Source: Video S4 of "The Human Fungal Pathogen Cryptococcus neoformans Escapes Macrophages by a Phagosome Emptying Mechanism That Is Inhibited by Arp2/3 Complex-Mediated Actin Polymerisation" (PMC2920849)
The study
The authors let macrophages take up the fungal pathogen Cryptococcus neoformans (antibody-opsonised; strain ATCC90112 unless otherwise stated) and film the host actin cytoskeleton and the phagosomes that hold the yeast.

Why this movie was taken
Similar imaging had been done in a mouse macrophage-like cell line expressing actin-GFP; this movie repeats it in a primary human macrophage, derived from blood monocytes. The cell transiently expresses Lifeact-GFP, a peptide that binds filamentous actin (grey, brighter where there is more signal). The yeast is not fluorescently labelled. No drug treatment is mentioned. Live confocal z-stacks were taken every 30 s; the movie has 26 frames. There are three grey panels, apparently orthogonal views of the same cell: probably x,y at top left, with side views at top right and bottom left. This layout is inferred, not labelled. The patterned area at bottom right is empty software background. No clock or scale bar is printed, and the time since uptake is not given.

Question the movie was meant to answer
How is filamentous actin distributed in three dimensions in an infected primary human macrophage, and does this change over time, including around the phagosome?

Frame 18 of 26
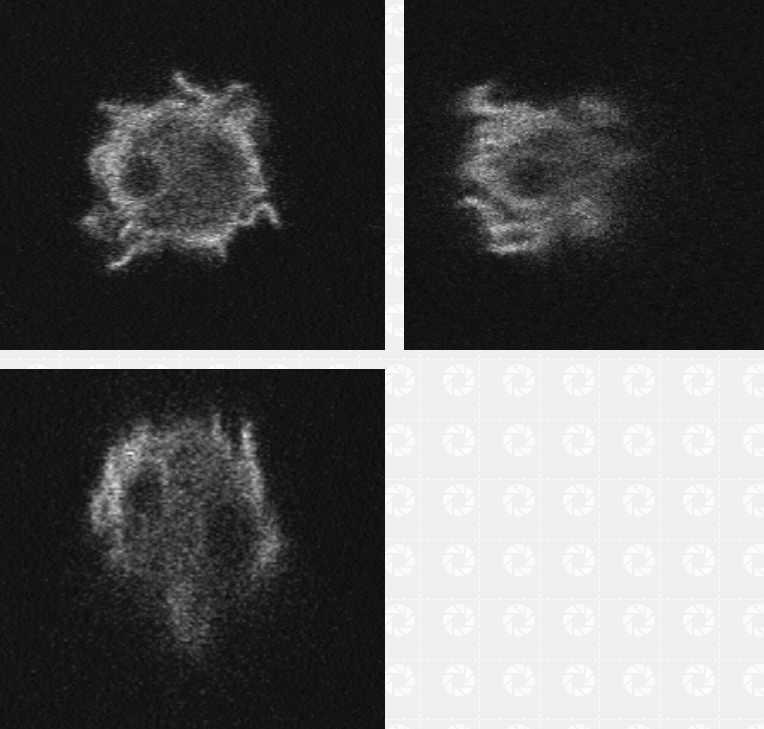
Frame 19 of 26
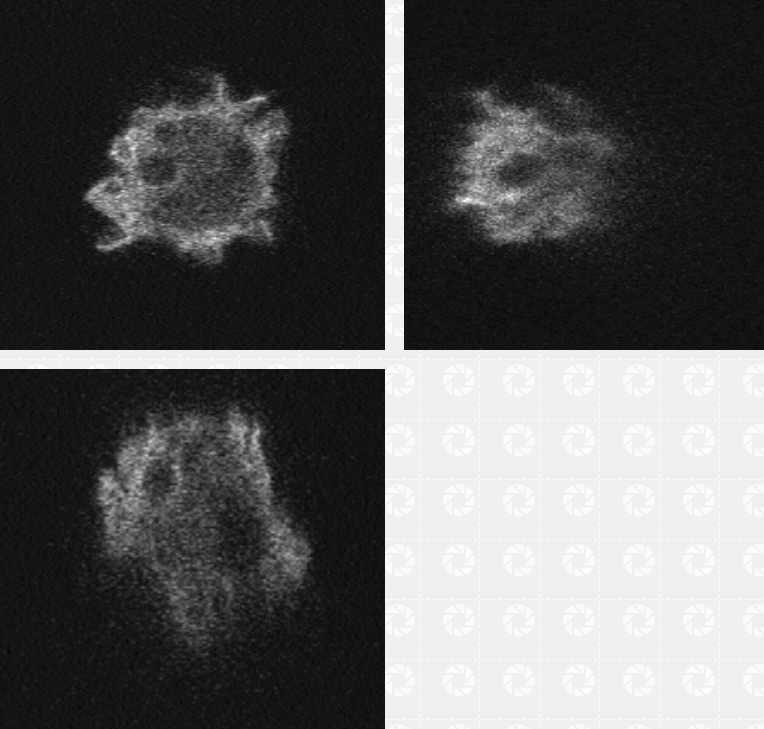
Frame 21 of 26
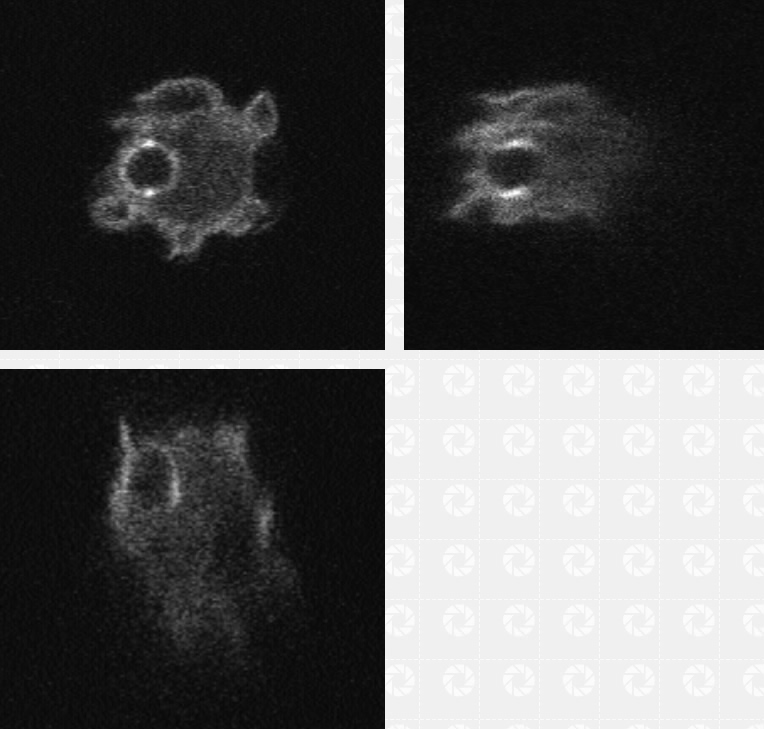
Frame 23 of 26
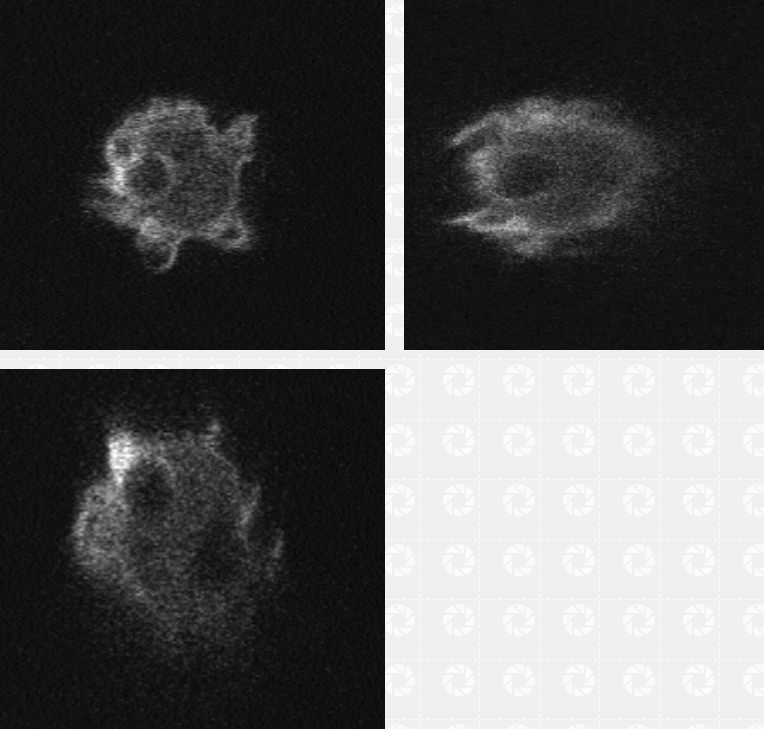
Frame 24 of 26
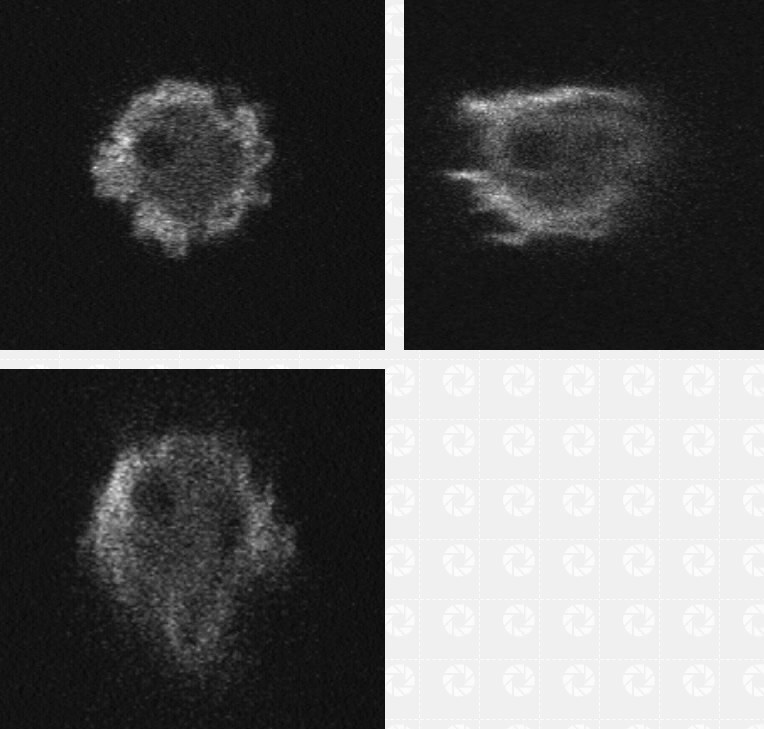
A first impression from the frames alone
One coat episode may travel around the phagosome as a splitting actin wave. Seen: frame 20 has one bright focus on the cell-facing rim. Frame 21 has a closed ring with its densest patches on two opposite sides, about a quarter-turn away. In frames 22-23 these are gone while a dense mass grows at the outer shoulder. Inference: a front may start at one site, split, run around the sphere and converge on the far side, like excitable actin waves on other membranes. Only one frame captures each stage, and the final mass may be cortex or a ruffle, so independent firing at several sites is equally possible.

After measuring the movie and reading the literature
Actin coat patches around a swallowed yeast
In one human macrophage, actin brightened different parts of the shell around a swallowed yeast over about two minutes, but with one picture every 30 seconds nobody can tell a splitting wave from separate patches and a nearby lump at the cell edge.

Two tests that the wave claim needs could not be run: stacks every few seconds to follow a front, and a membrane marker to separate phagosome coat from cortex. The wave is therefore neither shown nor excluded.

A macrophage holding a Cryptococcus yeast sometimes wraps the phagosome in a brief actin coat, a flash. The first reader proposed that one flash began on the cell-facing side, split, ran round the sphere and met on the outer side. This rests on one episode in one human cell.

Much of what the reader saw is there. In frame 20 the cell-facing rim brightens to about 2.5 times cytoplasm from no visible peak. In frame 21 the ring is nearly closed, densest on two opposite sides. In frames 22-23 a mass grows at the outer shoulder. Side views agree. Display scaling varies, so only within-frame ratios are used.

The links between stages are weak. The starting patch does not leave when the new ones appear: it is 2.6, then 3.0. The outer mass extends off the rim: its brightest side-view point is 1.3 radii from the centre, then 1.7, and that side was already bright before the flash. The order is absent in 0 of 2 other episodes having it; in one, a patch stays on the same side for four frames.

Some measurements go against my reading. In the main panel the outer mass peaks at the rim position and is 14 px wide against 9 px for rim patches, so it straddles rim and cortex. It begins in frame 22 while one patch is still bright, so a handover is possible. In Video S2, one cell, some successive frames suggest shifts of 40-90 degrees. A shuffling test found no ordered travel (p = 0.33 and 0.43), but a positive control showed that it misses most planted waves of moderate strength. It is not evidence against waves. The other movies opened cannot test movement.

The nearest known work is the source paper. It already says that actin appears at multiple sites and moves in waves or ruffles forming a cage, in flashes of 1-2 minutes, and that human cells behave alike. Fig 1F covers about frames 2-11, so this episode is not plotted. Figs 1, 2, 5, S1, S2, S4 and S6 were viewed; none tracks a front. What is left as new is only the unproven order.

Conclusion: multi-site flash beside an active cortex about 60%; some travelling actin about 20%; the split-and-converge wave about 10%; viewing effect about 10%. Mechanism is untested.

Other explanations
(1) A front starts cell-facing, splits, converges on the outer side: about 10%. For: patch order compatible (n = 1), S persists into frame 22 as the W mass begins, mass touches the rim, source describes waves. Against: E does not clear by frame 21; mass extends well off the rim; 0 of 2 other episodes show the order.

(2) Travelling actin without that fixed order: about 20%. For: consecutive same-sign S2 shifts of about 40-90 degrees in frames 21-24; authors' text. Against: some pairs reverse; rotation test null (best correlation 0.42 v 0.40, p = 0.33; flash core 0.41 v 0.40, p = 0.43). That null carries little weight: with planted fronts of 60 grey levels (S2 rim varies by about 35 SD) it found only 8-42% of single travelling fronts, and 0-25% of split pairs except at 90 degrees per frame (coherence found 12 of 12, but the maximum-correlation statistic 0 of 12); it was often reliable only at 100 levels.

(3) Viewing effect (rolling, slice choice, rescaling): about 10%. For: shifts in position and scaling. Against: patches seen in two orthogonal panels of the same frame, after normalisation.

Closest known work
PMC2920849 (opened; source): the nearest. Same movie and process; already states multi-site actin moving in waves or ruffles and forming a cage. Left over: only the unproven start-split-converge order in one episode.
PMC12111861 (opened in passages): review of self-organised actin waves in phagocytes, on the ventral plasma membrane in frustrated phagocytosis; differs in membrane and stage.
PMC5900056 (opened in passages): Cryptococcus exit from Dictyostelium, WASH/actin; no phagosome waves in the passages returned.
PMC5897098 and PMC5762918 (abstract openings only): stable actin cuff on Candida phagosomes; cortical waves in immune cells.
Yam and Theriot (Listeria) and Liebl and Griffiths (beads), cited by the source for earlier actin flashing, were searched for, not found and not read.

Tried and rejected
Rescaling as sole cause: rejected. My earlier statement that the frame 23 mass was at least twice as wide as the rim patches was too strong: measured 14 v 9 px, peaking at rim position in xy. My use of the S2 rotation test against waves is withdrawn: a positive control shows low power. Before removing the constant cortex pattern that test looked mildly positive (0.64 v 0.59). Width readings of 28-34 px for some frame 22-23 sectors are the fit running into cortex and are not used. Circle fits are good to a few px and weak in frames 11, 18, 19, 24, 25.

